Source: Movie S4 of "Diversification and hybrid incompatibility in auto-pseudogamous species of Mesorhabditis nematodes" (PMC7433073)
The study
The authors collected Mesorhabditis strains from around the world, compared their modes of reproduction and crossed strains with each other. Earlier work on one species, M. belari, showed that sperm activates every egg, but most eggs then develop without using the sperm DNA (gynogenetic) and only a few use it (amphimictic).

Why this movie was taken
To examine whether other species with few males reproduce like M. belari, embryos were recorded after fertilisation. This is a wild-type M. simplex embryo, strain JU2864, from a within-strain mating, which the authors class as amphimictic; a companion movie shows a gynogenetic one. It is a single panel of label-free time-lapse DIC (transmitted light), so there are no fluorescent markers and grey levels show only relief and texture. The printed clock runs from 0 to 3440 s, about 10 s per distinct image; many frames are duplicates. No scale bar is given for the movie.

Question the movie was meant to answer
What happens to the nuclei and the cell in this embryo during the recorded period after fertilisation?

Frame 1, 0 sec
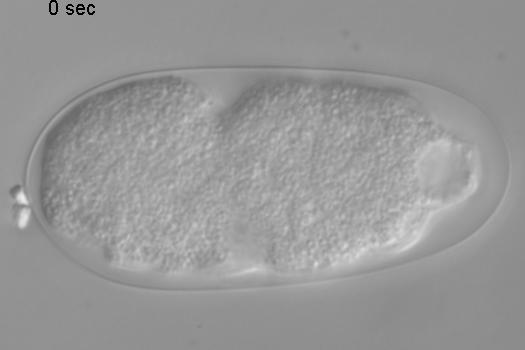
This is a fertilised M. simplex egg, a single large cell packed with yolk granules inside a clear eggshell. After fertilisation the oocyte finishes meiosis, and in an amphimictic egg both the maternal chromosomes and the sperm DNA form pronuclei. In C. elegans, these swell, the cortex contracts as the cell polarises, and the pronuclei meet before a spindle, organised by sperm-derived centrosomes, divides the cell unequally. In M. belari, gynogenetic eggs are activated by sperm but do not use its DNA. The test here is therefore whether two pronuclei form, meet and both contribute to the first division.

The embryo already appears to be in the contractile, pre-mitotic phase. Its surface has pulled away from the shell, and opposed indentations near mid-length narrow the cell without separating it. I read them as clefts of a ruffling cortex, driven by actomyosin, rather than cytokinesis, because no pair of daughter nuclei flanks them; the gynogenetic M. simplex embryo filmed for comparison opens several such clefts at its start. A smooth, granule-free round body lies against the cortex at one pole and is probably a swollen pronucleus; its parental origin cannot be told from this frame. The smaller clear patch beside the cleft could be granule-free cortical cytoplasm or a second pronucleus partly out of focus. A second pronucleus is thus not yet established.

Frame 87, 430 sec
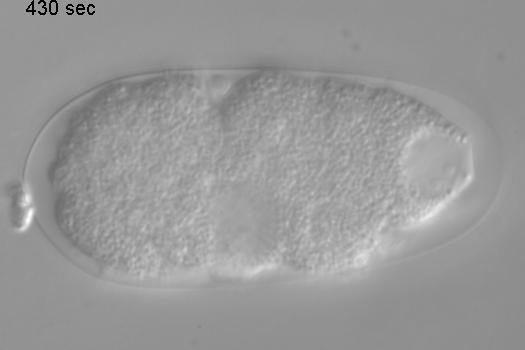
The embryo is still one contractile cell, and it now probably holds two pronuclei. The cortex at the pole opposite the pronucleus ruffles into lobes at about 70 to 100 s and again at 210 to 280 s, smoothing in between and afterwards. The mid-cell cleft shifts without cutting through, as expected of actomyosin ruffling rather than division. The polar cortex bulges around its pronucleus by 360 s, then relaxes to a taper. That pronucleus stayed at its pole and looks slightly larger, consistent with nuclear import and chromatin decondensation.

A larger granule-free area now lies inside the cytoplasm near mid-length, which I read as a second pronucleus. Its blurred edge and a change of focus mean it may have come into view rather than just formed or moved. In the gynogenetic M. simplex embryo, whose only visible pronucleus should be maternal, a clear patch at mid-cell becomes that pronucleus. By that comparison the mid-cell pronucleus here is probably maternal and the polar one paternal. Clear bodies lie in the shell gap on both flanks near mid-length, one beside this pronucleus and one in the opposite cleft. Either could be a polar body, so neither settles parental origin. The pronuclei have not met.

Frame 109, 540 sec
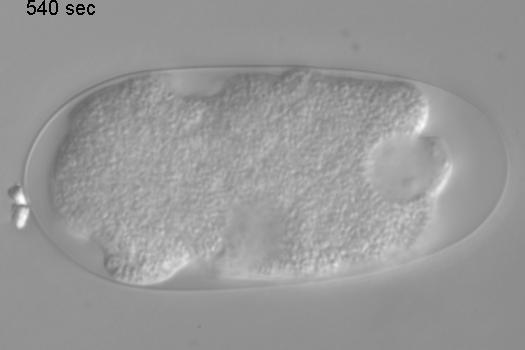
The zygote's cortex is contracting strongly while the two likely pronuclei remain apart. The tapered pole draws back from the shell between about 450 and 480 s, carrying its pronucleus slightly inward. A yolk-filled shoulder then rises beside it, and by 540 s a sharp notch leaves the pronucleus bulging under a thin, nearly granule-free rim. Because nucleus and cortex retreat together, I read this as cortical deformation, probably actomyosin squeezing yolky cytoplasm around the nucleus, rather than migration toward its partner.

From about 500 s the opposite half also puckers into a lobe, while the mid-cell cleft opens into a broad, shallow dent. A cleft that relaxes so readily fits general cortical ruffling. The polar pronucleus has enlarged slightly, consistent with continued nuclear import. The mid-cell pronucleus stays blurred and in nearly the same place. The clear body beside it spreads and flattens against the cell's edge, so it may have been a cortical bleb rather than a polar body.

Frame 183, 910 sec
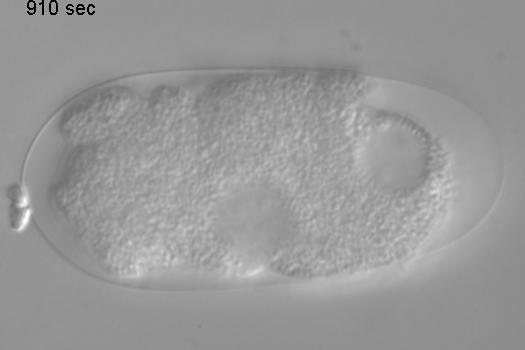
The zygote is still one cell with two unjoined pronuclei, but the polar pronucleus has begun to leave the polar cortex. At 540 s it bulged against a nearly bare rim; by 850 to 910 s yolk granules fill a band between it and the pole, while that edge of the cell has barely moved. It still lies close to the cortex of one flank. This small shift is therefore more than cortical deformation. It could be the start of microtubule-based migration, as in C. elegans, or cytoplasm flowing in behind the nucleus; no asters are resolved.

The mid-cell pronucleus now appears as a large, rounder granule-free area, strengthening its identification, though a focus change from about 860 s probably accounts for much of its apparent growth. The polar one is no longer clearly enlarging. A small round body inside it, clearest from 600 to 780 s, is probably a nucleolus.

Actomyosin contractions continue: a cleft deepens near 660 s as the far pole dents, then both relax, and new lobes pucker the cortex by 850 s. None cuts through.

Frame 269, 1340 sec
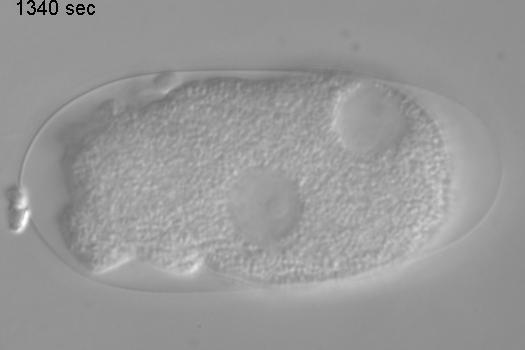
The two pronuclei are drawing somewhat closer but have not met, and the cell is still undivided. A focus shift at 920 to 940 s blurs the polar pronucleus and gives the mid-cell body a sharp round outline, confirming a second pronucleus, roughly a tenth wider and at a different depth. The polar pronucleus moves steadily away from the pole, but toward the flank: by 1340 s it presses against the lateral cortex. The mid-cell pronucleus shifts slightly inward from the opposite flank and shows a nucleolus-like body between about 1200 and 1340 s. Microtubules or cytoplasmic flow could drive these slow shifts.

Contractility is now lopsided. The pole far from the polar pronucleus flattens by 1120 s, splits into deep lobes by 1270 s, then relaxes, while the pronuclear pole stays smooth. In C. elegans, actomyosin ruffling persists anteriorly as the sperm-defined posterior smooths, which again suggests that the polar pronucleus is paternal. A clear body in the shell gap at the flank cleft is in view from about 1050 s and keeps its identity as the cortex moves, so it is probably a polar body; it was glimpsed at the same place at 430 and 940 s.

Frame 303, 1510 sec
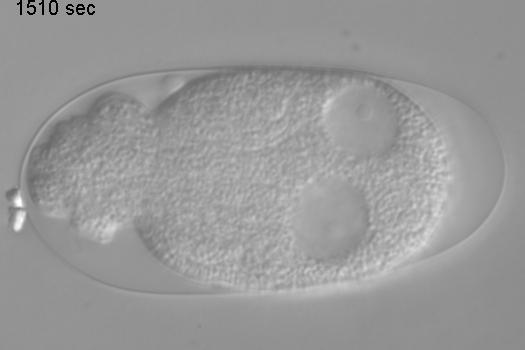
The presumed maternal pronucleus is now migrating clearly toward the other one, while the zygote polarises into contractile and smooth domains. From 1340 to 1510 s it travels nearly one of its own diameters toward the smooth pole, roughly halving the cytoplasm between the two pronuclei. The presumed paternal pronucleus shifts only slightly inward. Because the far end of the cell extends the opposite way, this is not a whole-cell shift. In the gynogenetic M. simplex embryo, the lone pronucleus makes the same journey from mid-cell to the smooth pole, which supports a maternal identity here and shows that the move does not need a swollen partner nucleus. In C. elegans, dynein draws the maternal pronucleus along sperm-aster microtubules; that is probable here, though no asters are resolved and cytoplasmic flow may help.

The furrow deepens on one side by 1400 s, then on both, and moves toward the far pole as that end ruffles into a lobed cap reaching the shell. The smooth domain thus expands while contractility is confined to the cap, as in C. elegans polarisation. With both pronuclei on one side of this incomplete neck, it is best read as a pseudocleavage furrow.

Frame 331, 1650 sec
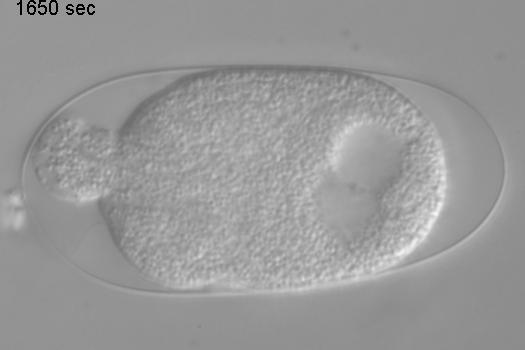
The two pronuclei meet, so maternal and paternal genomes now lie side by side, as expected for an amphimictic egg. The pronucleus near the flank moves inward more than its partner, and by 1560 s they touch. They stay pressed together to 1650 s with a thin line of granules between them, so they are apposed rather than fused. They meet within the smooth domain and have not yet centred. Dynein pulling along sperm-aster microtubules probably brings them together, as in C. elegans, though no asters are resolved. The nucleolus-like body drops from view after about 1560 s, but the plane through the nuclei also changes as they move, so this does not show nucleolar breakdown.

The furrow keeps moving toward the far pole and its neck narrows by nearly half. The lobed cap shrinks to a knob as the main body extends toward it, so cytoplasm probably drains back through the neck. The cap shows no nucleus and remains attached, still favouring pseudocleavage. In C. elegans this furrow relaxes as the pronuclei meet (PMC2323969); here it is still tightening.

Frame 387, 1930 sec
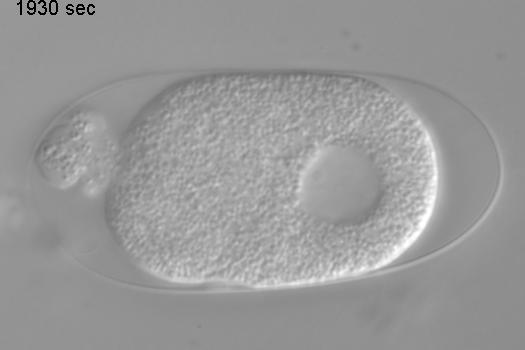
The two apposed pronuclei turn as a pair, so that one comes to lie above the other along the viewing axis. The presumed maternal pronucleus blurs between 1700 and 1790 s while its partner stays sharp and moves over its position, but changes of focus bring it back as a larger nucleus near 1680 and 1830 to 1840 s. At 1750, 1810 and 1930 s another plane shows one round disc, about as wide as a single pronucleus. A seam separates the two until about 1770 s, and granules then mark a groove between them. The genomes therefore probably still lie in two nuclei, as in C. elegans, where pronuclei do not fuse at once (PMC2323969). Nucleolus-like bodies, seen in some planes through 1930 s, and sharp outlines argue against envelope breakdown.

From about 1820 s, yolk-poor patches with faintly radial granules appear at opposite edges of the groove. They are probably the asters, set steeply across the cell, and the pair edges toward mid-cell.

The far-pole knob loses its visible neck from about 1740 s. It looks lobed in some planes and compact in others, so it is not clearly fragmenting. It is either an anucleate piece of cytoplasm or still joined by a thin bridge outside this plane; the comparable knob of the gynogenetic embryo keeps its place for several minutes too. Cortical ruffling has otherwise subsided.

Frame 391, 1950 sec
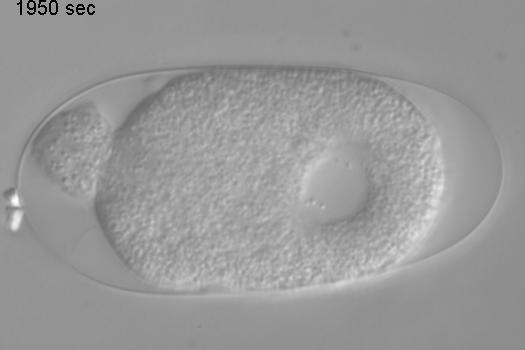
The two pronuclei probably still lie stacked, with the centrosomes on opposite sides of their junction. The plane of focus jumps at 1950 s, so the smaller nuclear profile need not mean shrinkage. It fits a section near the contact between two apposed spheres, and the few granules at two opposite edges could be cytoplasm caught in the groove between them. This favours stacking over fusion, though condensed chromatin at the nuclear edge remains a possible identity for those granules.

Just outside these edges, smooth patches have few yolk granules, as expected where asters exclude yolk. They define an axis about 55 degrees from the long axis of the cell, so if they are centrosomes, the pair would still have to rotate for a lengthwise spindle. The nuclear outline remains distinct, with no spindle visible.

The far-pole fragment appears in this plane as one compact, granular mass touching the cell.

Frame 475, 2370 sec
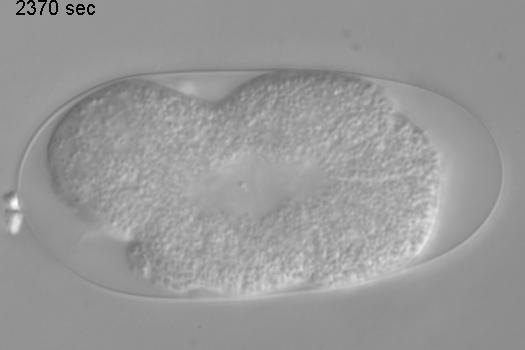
The zygote turns its pronuclear pair lengthwise and enters mitosis: the nuclear envelopes break down and a spindle forms near mid-cell. The axis through the two presumed asters swings from about 57 degrees off the long axis at 1970 s to 36 at 2060 s, 14 at 2130 s and less than 10 by 2170 s, while the complex moves toward the far pole by most of a pronuclear diameter. This is the centration and rotation known from C. elegans, probably driven there and here by dynein pulling on astral microtubules. The nuclear profile gains tapered ends by 2090 s, and by about 2160 s its sharp outline gives way to a long, yolk-poor zone. By 2370 s granules line up in streaks from one end of the spindle toward the smooth pole, consistent with an aster. No separated chromosomes are visible and the clear zone is not steadily lengthening, so anaphase is not established.

The far-pole knob merges broadly with the cell by 2230 s and is absorbed by about 2310 s, as happens in the gynogenetic embryo. It had probably stayed joined by a thin bridge, which makes the earlier furrow a pseudocleavage. The far pole then swells again from 2330 s, and by 2370 s new indentations cut in from both flanks. They could begin cytokinesis, but they lie obliquely, toward the far pole, rather than clearly across the spindle's middle, so renewed cortical contraction remains possible.

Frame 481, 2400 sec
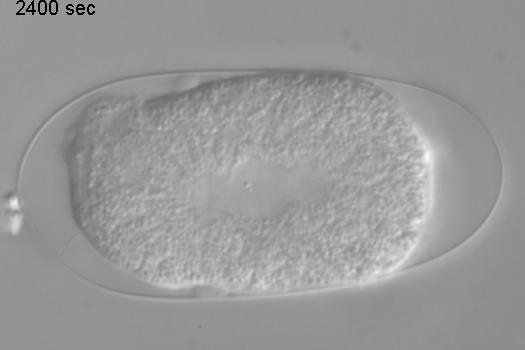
The zygote abandons the paired indentations of 2370 s and rounds up around a spindle that has not visibly elongated. Within about 30 s, the notch on one flank flattens and the one opposite disappears, while the far-pole cap draws back from the shell and flattens. A furrow that reverses this quickly, with no separated chromosomes or daughter nuclei, was not cytokinesis but renewed cortical contraction, as I had left open.

Actomyosin tension probably spread more evenly around the cortex, pushing cytoplasm back into a blunter, shorter cell. Mitotic stiffening of the cortex could contribute. Contractility remains strongest at the far pole, where a thin granule-poor rim and a small new notch appear by 2400 s.

The yolk-poor spindle zone keeps nearly the same size, position and lengthwise tilt, consistent with prometaphase or metaphase. Faint granule streaks now run from it toward the far pole, hinting at the second aster.

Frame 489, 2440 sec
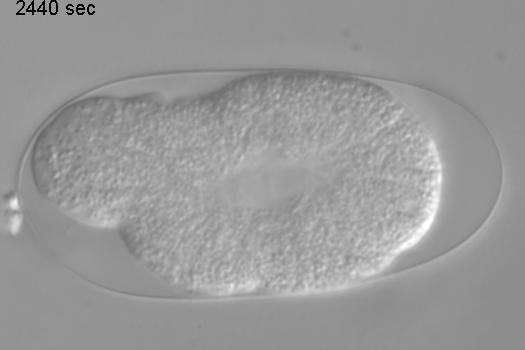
The zygote's rounding was brief: its far pole, the presumed anterior, now pushes out a broad lobe while the spindle stays put. By 2420 s the cap bulges toward one flank behind a smooth, granule-poor rim. By 2440 s yolk has moved up into the lobe, which nearly reaches the shell. A clear rim that then fills with granules suggests pressure-driven bulging, probably where the cortex is weak or locally detached from the membrane, with cytoplasm flowing in behind. The quick reversal makes the lasting mitotic stiffening I suggested at 2400 s unlikely.

At the lobe's base, one flank folds into a sharp notch opposite a broader dent, probably through local actomyosin contraction. This neck again lies between the spindle and the far pole, so it is not yet convincing as cytokinesis.

The yolk-poor spindle zone has not lengthened and no separated chromosomes are visible. Granule streaks fanning toward the smooth pole are clearer, strengthening the case for an aster there and suggesting a spindle still before clear anaphase.

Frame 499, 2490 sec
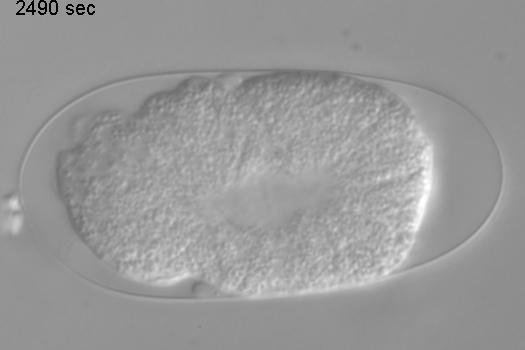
The zygote pulls its far-pole lobe back in while the spindle stays assembled, so this is another reversible bout of cortical contraction. The lobe's tip puckers by 2460 s as its base tightens on one flank. By 2480 s the cap has left the shell, yolky cytoplasm has filled out the notched flank, and small folds remain. At 2490 s a faint, clear bulge borders the folded corner, probably a bleb or a ruffle partly out of focus. Actomyosin tension probably drives the retraction, mainly at the presumed anterior.

Shallow indentations now sit on both flanks closer to the spindle, each with a small clear body against the shell. One of these is the probable polar body seen earlier on that flank; the other, on the opposite flank, could be a second polar body or a bleb. The indentations remain offset toward the far pole, so cytokinesis is not established.

The yolk-poor zone shifts slightly with the cytoplasm but has not clearly elongated. A faint line crosses its middle from 2460 s, possibly a metaphase plate, and granule streaks toward the smooth pole remain strong, consistent with an aster. No separated chromosomes are visible.

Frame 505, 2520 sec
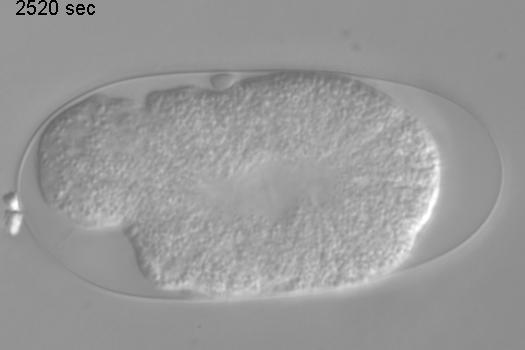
The zygote starts another bout of anterior bulging, the second in about 100 s, while the spindle stays assembled near mid-cell. By 2500 s one flank of the presumed anterior has drawn in to a straight slope. By 2510 s the cap has swollen almost to the shell, and by 2520 s a sharp notch undercuts the granule-filled lobe, opposite a shallower fold. Local actomyosin contraction on that flank probably squeezes yolky cytoplasm into a less tense part of the cortex.

The shallow indentation nearer the spindle flattens on the same flank, and the new notch again lies beyond the spindle, so neither behaves like a cytokinetic furrow. A clear body persists on the other flank, perhaps a polar body.

At 2500 to 2510 s, a small radiating figure appears at the spindle end facing the smooth pole, strengthening the case for a centrosome and aster there. The spindle zone then blurs, so slight lengthening cannot be judged; separated chromosomes remain unresolved and anaphase unproven.

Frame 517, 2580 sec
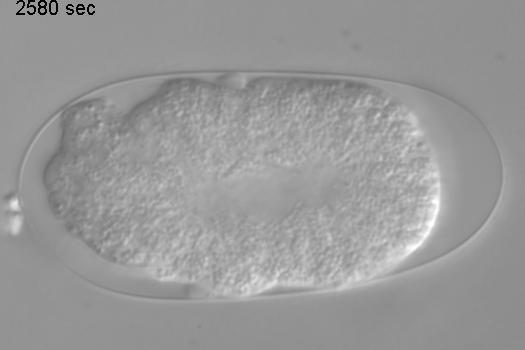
The zygote ends its second anterior bulge as quickly as the first, and the contraction shifts from one flank to the other while the spindle persists. The presumed anterior lobe draws back from the shell between 2540 and 2550 s, and yolky cytoplasm fills the sharp notch, leaving a smooth slope by 2570 s. A nearly granule-free bleb protrudes at the tip by 2550 to 2560 s, then fills with yolk, supporting pressure-driven bulging with cytoplasm flowing in behind. On the opposite flank, a dent beside the clear body deepens near 2540 s and relaxes, then a new fold cuts off a small corner lobe by 2580 s. Local actomyosin contractions probably drive this alternation; none makes a lasting cytokinetic furrow.

The clear body stays in the shell gap as the cortex moves, favouring a polar body over a bleb. The spindle zone looks slightly narrower by 2580 s but has not convincingly lengthened. Streaks persist toward the smooth pole, whose cortex is now faintly scalloped, possibly through astral pulling. Anaphase remains unproven.

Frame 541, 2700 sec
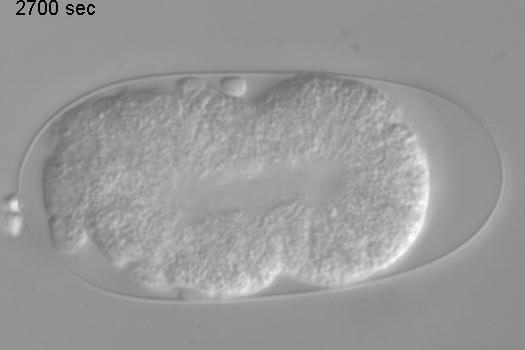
The zygote most likely passes through anaphase and begins cytokinesis. From about 2620 s, the yolk-poor spindle zone grows longer and thinner, reaching about a third more than its 2560 s length by 2700 s, with a broad granule-poor aster at each end and streaks reaching toward both poles. Microtubules probably separate the chromosomes as cortical pulling draws the asters apart, although the chromosomes themselves are not resolved.

By 2680 s the cortex dents on both flanks, and by 2700 s these dents deepen into opposed furrows across the spindle, unlike the earlier contractions beyond it. Spindle and aster signals probably focus actomyosin there. The furrow lies nearer the smooth, presumed posterior pole, predicting a smaller posterior daughter. The scalloping of that pole fades by 2660 s, so it gives only weak evidence for pulling.

Contractility persists at the anterior, where one corner lobe flattens and another forms on the opposite flank. A second rounded body rises beside the probable polar body from 2660 s, but it grows out of the cortex and lacks the first one's sharp complete outline, so it is more likely a cortical bleb than another polar body.

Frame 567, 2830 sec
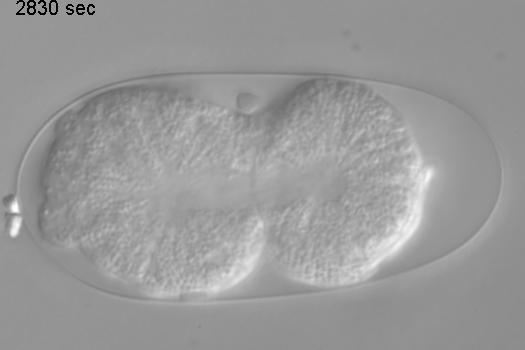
The zygote is now clearly in cytokinesis, because its furrow keeps ingressing across the elongated spindle instead of relaxing as the earlier contractions did. The cut is lopsided: the flank opposite the presumed polar body advances most, reaching the edge of the yolk-poor spindle zone by 2830 s. The neck narrows by roughly two-fifths but stays open. A faint line across the spindle's middle at 2830 s may be furrow membrane seen out of plane. An actomyosin ring is probably constricting, with stronger contraction or less resistance on one side.

The spindle zone lengthens a little more by 2740 s and then holds, with granule streaks radiating widely into both halves, consistent with late anaphase microtubules. Daughter nuclei are not yet visible. The presumed posterior half is smaller, as the furrow's position predicted.

Anterior lobes largely flatten by 2740 s, and the rounded body beside the polar body sinks back into the cortex, as a bleb would, so contractility is concentrating at the furrow. At the posterior pole a small point appears from 2740 s and stays put while the adjacent cortex draws back, perhaps a membrane tether or fold.

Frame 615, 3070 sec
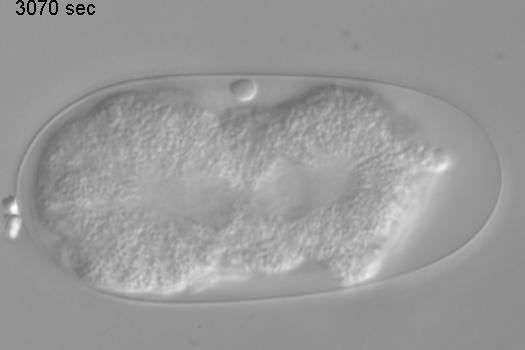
The zygote completes, or very nearly completes, its first cleavage, and at least one daughter nucleus probably re-forms. A thin membrane boundary crosses the yolk-poor midzone from flank to flank by 2870 s and persists to 2990 s, so the actomyosin ring has closed at least in this plane. The presumed posterior daughter is smaller, matching the furrow's position.

In that daughter, the clear zone resolves into a rounder, smoother body beside the boundary by 3070 s, with a granule-poor extension and streaks toward the posterior pole. I read this as a nucleus swelling as its envelope re-forms and imports protein, with its aster on the polar side. The anterior clear zone is less defined.

From 3030 s the boundary is mostly lost from view and one notch flattens into a broad hollow. The daughters may be flattening together, with focus hiding the membrane, but furrow regression cannot be excluded. Contractility returns: an anterior bleb at 2990 s is transient, while the posterior cortex is drawn into a straight edge with pointed corners.

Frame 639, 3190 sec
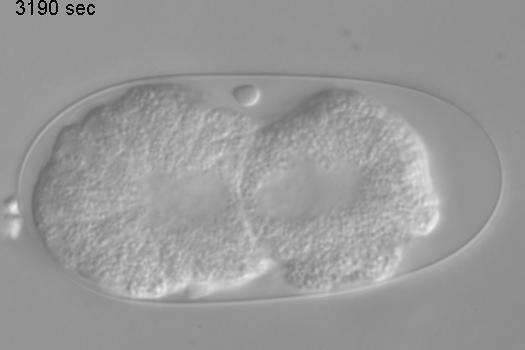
The embryo now has two cells, because the membrane between the daughters returns to view by 3130 s and spans flank to flank from 3150 to 3190 s. This makes the furrow regression I left open at 3070 s unlikely; the boundary had probably gone out of focus. At 3150 to 3170 s it bows toward the larger anterior daughter, as expected if the smaller posterior cell has higher internal pressure, then straightens slightly.

The posterior daughter rounds up. Its straight polar edge fills with yolk and becomes convex, while the pointed corner shifts along the pole and blunts into a small lobe. Relaxing actomyosin tension probably lets cytoplasm flow back there, while the anterior cortex becomes finely scalloped by 3190 s.

The posterior nucleus stays beside the boundary, round and clearest near 3150 s, with a granule-poor zone, probably its centrosome and aster, on the polar side. The anterior clear zone mirrors it, but its nuclear edge remains unresolved.

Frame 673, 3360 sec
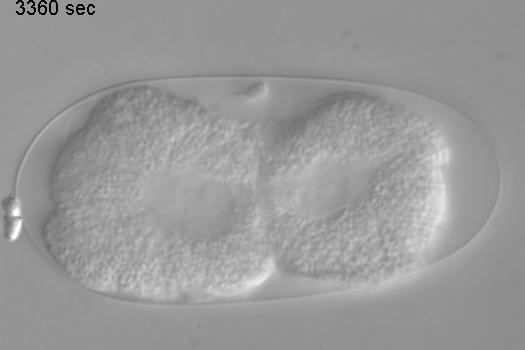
The embryo stays two-celled and both daughters are probably rebuilding their nuclei and settling them into place. The posterior nucleus starts close against the shared membrane and by 3360 s sits nearer its cell's centre. The whole embryo also shifts toward the posterior, but less than this nucleus does. Its granule-poor extension, probably the centrosome region, swings from the pole toward the flank bearing the polar body. Microtubules pulling on the centrosomes could move and turn the complex, as in C. elegans P1, though separated centrosomes are not resolved. The anterior clear zone becomes rounder and better bounded, so a nucleus there is now likely, although focus contributes.

Contractility continues but no longer threatens the division. The posterior corner lobe is absorbed by 3220 s, and a small polar bleb at 3240 s flattens by 3280 s, consistent with a brief release of cortical tension. The anterior cortex retracts from the shell and gains a shallow dent. The membrane persists, strengthening the case for completed cleavage.

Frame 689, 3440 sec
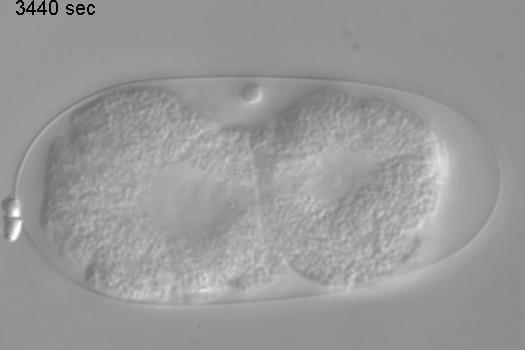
The embryo ends the recording as two separate, unequal cells whose cortices still contract, and no second division is visible. The membrane between them persists throughout. By 3440 s the cleft on the polar-body flank is deeper, as the anterior daughter's cortex draws inward, probably through actomyosin tension. On the opposite flank, the anterior daughter's cortex lifts from a small clear body at the shell at 3380 to 3410 s, then the body blurs. A similar body showed at this spot at 2490, 2700 and 3330 s, so it is more likely a lasting structure, perhaps the other polar body, than a fresh bleb.

The anterior nucleus is large, round and well bounded at 3380 to 3410 s, with granule streaks suggesting microtubules around it. The posterior one narrows obliquely from 3420 s; centrosome movement, preparation for mitosis or a focus shift could each explain this.

Overall, two pronuclei met before one spindle and an unequal first cleavage, supporting amphimictic development. Without a DNA label, inheritance of both parental genomes remains inferred.

